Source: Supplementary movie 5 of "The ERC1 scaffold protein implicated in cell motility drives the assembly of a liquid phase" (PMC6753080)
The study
The authors express tagged ERC1, a scaffold protein linked to cell motility, in cultured cells and examine the bright cytoplasmic accumulations it forms, using live confocal imaging, photobleaching, deletion mutants and protein biochemistry.

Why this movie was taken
It is part of the basic description of how these accumulations behave in living cells. A COS7 cell transfected with GFP-ERC1 (wild-type, full length) is filmed by confocal microscopy in a central cytoplasmic plane, at 37 °C. There is a single panel in greyscale; white is GFP-ERC1 fluorescence. No other marker is shown, and no bleaching step is described for this movie. The stated interval is 0.52 s per frame and the stated duration 31 s, but the file has 100 frames, which does not match at that interval, so the real time span is uncertain. No clock or scale bar is visible in the frames seen.

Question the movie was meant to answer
How do the individual GFP-ERC1-positive structures behave over seconds, in shape, size, position and number?

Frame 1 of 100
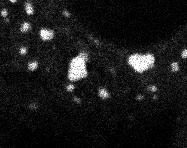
This COS7 cell is overexpressing GFP-ERC1, and it has concentrated much of the protein into discrete cytoplasmic bodies. ERC1 is a long, largely coiled-coil scaffold. In other work it binds liprin-α and LL5 proteins near the cell edge, where these complexes help turn over adhesions, anchor microtubules and receive exocytic vesicles. Its ability to self-associate and bind several partners probably lets it build large assemblies, more readily when it is in excess.

Here two large bodies, one elongated with a dimmer lobe at one end and one notched and heart-shaped, lie among more than a dozen smaller, mostly rounder ones. The surrounding cytoplasm carries only a faint haze, so the protein is strongly enriched in the bodies, although near-saturated signal hides any internal structure in the large ones. The dimmest small bodies may hold less ERC1 or sit partly outside the confocal plane.

One frame cannot reveal their material state. The lobed outlines could come from smaller bodies joining, from clusters not resolved as separate, or from a stiff aggregate. Fluid bodies should fuse and relax toward round within seconds to minutes; solid ones should keep their outlines, even if they drift. GFP-ERC1 alone cannot show whether membrane surrounds them.

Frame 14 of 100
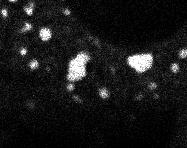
The larger ERC1 bodies are changing shape within seconds, which favours a deformable, fluid-like material over a rigid aggregate. The oblong, medium-sized body nearest the elongated one becomes almost circular, mostly in the first half of the interval, and the heart-shaped body loses most of its notch, leaving a blunt triangle. Surface tension would do this if ERC1's contacts break and re-form quickly: the molecules rearrange and the surface shrinks. A stiff particle tumbling through the thin optical section could mimic one such change, but less easily both.

The elongated body is not rounding. Its dim end lobe brightens steadily and broadens, so ERC1 has either flowed into it or a joined neighbour has moved into the plane; this view cannot separate the two. Incomplete mixing, viscosity or cytoskeletal confinement may hold it out of round.

Most small bodies only jiggle locally, with no clear long-distance transport and no complete fusion of separate bodies yet.

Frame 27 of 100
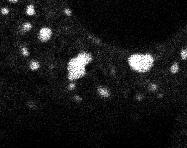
The ERC1 bodies keep deforming, but not all toward round. The former heart-shaped body continues to relax: its tapered lower end fills out mostly in the first half of the interval, leaving a blunt, wide oval with a faint dip on top. The medium body that had become circular stays close to circular, as expected of a droplet near its lowest surface area.

The elongated body does the opposite. Its upper lobe, now nearly as bright as the rest, leans outward and deepens the concavity on one side. Surface tension alone should fill that in, so something probably holds or pulls the lobe, such as cytoskeleton or a neighbouring organelle, or else it is a second body incompletely merged or shifting through the plane.

A small body in the upper cluster first dims and spreads into two faint parts, then becomes compact again in the second half. Stretching followed by recoil or coalescence would do this, but the dimming suggests that it also moved through the focal plane. The small body beside the elongated one's lower end comes closest to it about a third of the way through, then draws back and remains distinct, so contact-range proximity does not guarantee rapid fusion.

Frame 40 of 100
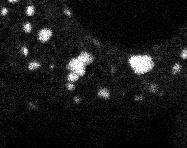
The elongated ERC1 body now looks like several bodies in contact rather than one droplet. Its lower end narrows from about a third of the way through the interval and then rounds into a distinct lobe, with a neck and a slightly dimmer seam setting it off from the middle. The upper lobe also keeps its own outline, and the small neighbour below still has not merged. This favours the earlier alternative of incomplete merging over a single body being pulled. ERC1 bodies may adhere and fuse slowly, or motor and cytoskeletal forces may be splitting one. Bodies shifting through the optical section could also reveal the seam, although the overall focus looks steady here, and no piece has clearly separated.

Elsewhere, a small body on the nuclear-free left side stretches early from nearly round to oval and mostly stays so, while the small oval body just above it rounds up by mid-interval and then stretches again. The medium body is slightly oblong for most of the interval and nearly round again by the end, so local forces probably compete with surface tension. The former heart-shaped body changes modestly, and most other bodies hold position.

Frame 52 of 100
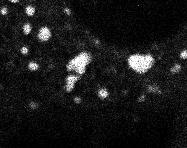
The ERC1 assembly is exchanging parts: its lower lobe detaches from the main body while joining the small neighbour below. The lobe and neighbour are still two beads through about the middle of the interval; then the neck between them fills, and they form one tapered body. Meanwhile a dark cleft opens above the lobe, leaving at most a thin link on one side. The upper lobe blends into the middle as their notch fills. Coalescence of fluid bodies explains the joining, and the neighbour's long delay suggests that a barrier, such as trapped cytoplasm or tethering, had to give way first. Surface tension would not open the cleft unaided, so cytoskeletal or organelle forces probably pull there, although tilting through the optical section could contribute.

Two small oval bodies on the left become rounder, so their stretching was reversible. The former heart-shaped body regains a shallow dip and tapered base, so its earlier rounding was not a one-way relaxation.

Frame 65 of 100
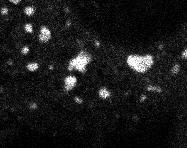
The ERC1 assembly completes its exchange: the piece made from the lower lobe and its neighbour loses its link to the main body early in the interval, and a dark gap remains between them. Freed, this piece shortens and thickens from a tapered rod into a compact, pear-like body, as surface tension would do once a pull or tether is released. The focal plane seems to be starting to shift, because haze rises over the nucleus and in the thin peripheral cytoplasm, but the piece keeps its area and brightness as it shortens. That supports real fission and relaxation over a tilting seam, although a connection outside the plane remains possible.

The main body does not round up. Its underside stays forked around the gap, so something unlabelled, perhaps an organelle or cytoskeleton, probably still indents it. The former heart-shaped body regains a clear notch, mostly late, and two bodies on the left stretch early into ovals and stay so. Such reversible shape changes suggest soft material under fluctuating local forces. A dim body near the nucleus fades while another appears below it, more likely through focal movement than dissolution and assembly.

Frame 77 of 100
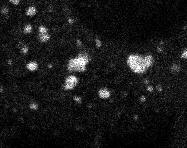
The freed ERC1 piece and its parent draw close again before partly drawing apart. Around mid-interval the gap between them fills with faint signal, the piece lengthens again, and the parent's left side dims and blurs; by the end the gap is clearing. Brief re-bridging by soft material could do this, but so could blur from a parent edge leaving the plane. Haze over the nucleus and in the thin peripheral cytoplasm keeps rising while several large bodies dim; this points to focal shift, since bleaching cannot raise signal. The fork in the parent's underside also fills, either because an indenting force has eased or through the same shift.

A second body now begins to look divided: the oval one in the upper-left cluster loses signal in its lower half about midway, then narrows at the waist into two joined beads. This could be early fission under local pulling, but focal shift revealing two incompletely merged parts fits as well, and the beads have not separated.

The heart-shaped body's notch deepens and one lobe dims, while a lower-left oval becomes slightly rounder late. Soft bodies thus keep relaxing and deforming side by side, without a shared trend. Below the heart-shaped body, a faint rod resolves early into two dots, by separation or by tilting through the plane.

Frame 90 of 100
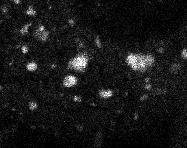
The freed ERC1 piece finishes rounding: its tapered lower end draws in, mostly late, leaving a nearly circular body. The gap to its parent, partly filled earlier, is clearly dark again, so any renewed link was brief. Rounding is what a fluid body does once no longer pulled, and the cleared gap supports fission.

The lone medium body does the reverse. It stays compact for the first half, then flattens quickly into a bean-like bar and remains so, probably because an unlabelled organelle or filament presses on it, although a tilt could contribute. The heart-shaped body loses its deep notch by about mid-interval and its lower tip flattens, so that indentation was again reversible; its dimmer lobe persists.

The two-bead body in the upper-left cluster did not divide: the beads merge into one outline early, then become broad and dim, with one bright spot left. That weakens the early-fission reading and favours movement through the focal plane. Its neighbour also stretches and dims from mid-interval, so both may be shifting together.

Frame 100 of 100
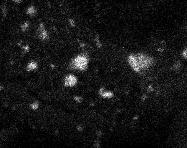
The ERC1 bodies keep deforming without settling to a common shape. The freed piece stays round and separate to the end, so the split is the best-supported fission here. Its parent looks more compact, mainly because its dim left shoulder fades, which movement out of the plane could explain as well as contraction.

The bar-like body does not recover: around mid-interval one end turns up, and it finishes bent with a small knob. A local push or pull on soft material could do this, as could a small body docking there. The former heart-shaped body tapers toward a triangle while both its bright and its dim side lose about a fifth of their signal. Haze over the nucleus and in the thin peripheral cytoplasm has become stronger than before the split, so this body is probably leaving the plane, with some bleaching possible, rather than releasing its ERC1. Below it, two dots become one, by merging or by one leaving the plane.

Taken together, the bodies fuse, split and relax like viscous condensates, with most staying near their starting positions. Liquid-like behaviour is the simplest reading, but this movie shows neither molecular exchange nor whether membrane is absent.

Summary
ERC1 is a self-associating coiled-coil scaffold, and this overexpressing COS7 cell gathers much of it into micrometre-scale or smaller cytoplasmic bodies (size is estimated, as there is no scale bar) in a dilute cytoplasmic pool. In other work, LL5 and liprin-α1 proteins gather in such GFP-ERC1 condensates (PMC10337942). At 0.52 s per frame, which fits the companion movies, the file spans about 52 s; the stated 31 s would cover its first 60 frames. Within the first 14 frames an oblong body became nearly circular and the heart-shaped body lost most of its notch, as surface tension would do to a soft material. The elongated body instead became lobed. Its lower lobe merged with a small neighbour over frames 43–51 while a cleft opened above it; the link was gone by about frame 60. The gap partly refilled near frame 73, then cleared, and the freed piece was nearly round by frame 90. Relaxation was never one-way: the heart-shaped body was notched again by frames 65–77, and a compact body became a bent bar by frame 100. Tension within the bodies probably competes with forces from the surrounding cytoplasm. A focal shift from about frame 50 limits what the later frames can prove.

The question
The movie answers partly. Shape is the clearest part: ERC1 bodies round, indent and stretch within seconds, often reversibly. Position changes little; most bodies jiggle locally, without clear long-range transport. Size and number change through one well-supported fusion (about 4 s for the neck to fill) and one likely fission, which takes about 15 s from first seam to lost link. The seam was well developed before the focal shift began, and the freed piece kept its brightness as it shortened; both favour real fission, although the parent may have been several incompletely merged bodies from the start. The supplement also lists this movie as fission of a droplet. Total number cannot be counted reliably, because small bodies appear and fade as if crossing the focal plane. This behaviour fits liquid-like condensates. In the companion bleaching movie a bleached body regains roughly 70% of its peak signal in about 20 s, which supports molecular exchange, but this single plane cannot show exchange or absence of membrane.

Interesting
1. The lower lobe leaves its parent while joining a neighbour, then rounds. Surface tension alone would not split a droplet, so cytoskeleton or organelles may pull on it. The faint refilling of the gap near frame 73 could be brief re-bridging or out-of-focus blur. Confidence in the split is moderate to good, in its cause low. Filming volumes with microtubule, actin and ER markers, then adding nocodazole or latrunculin, would test this.

2. That neighbour lies almost against the elongated body for some 40 frames before merging, and even approaches and backs off near frame 20. In the companion fusion movie two bodies also sit in near contact for about 55 frames before their neck fills. Trapped cytoplasm, tethering, a surface layer or a gap in depth could delay contact. Confidence in the delay is good, in its cause low. Correlative electron microscopy and two-colour fusion assays would help.

3. The heart-shaped body keeps its total signal for about 46 frames, then loses nearly half of it, while signal over the nucleus and in the thin peripheral cytoplasm roughly doubles and new small bodies appear there. Bleaching cannot raise signal, so a focal shift is the main cause; ERC1 redistribution is weakly supported. Late beading, fading and flattening should be read with this in mind. Fast z-stacks with a nuclear marker would separate them.

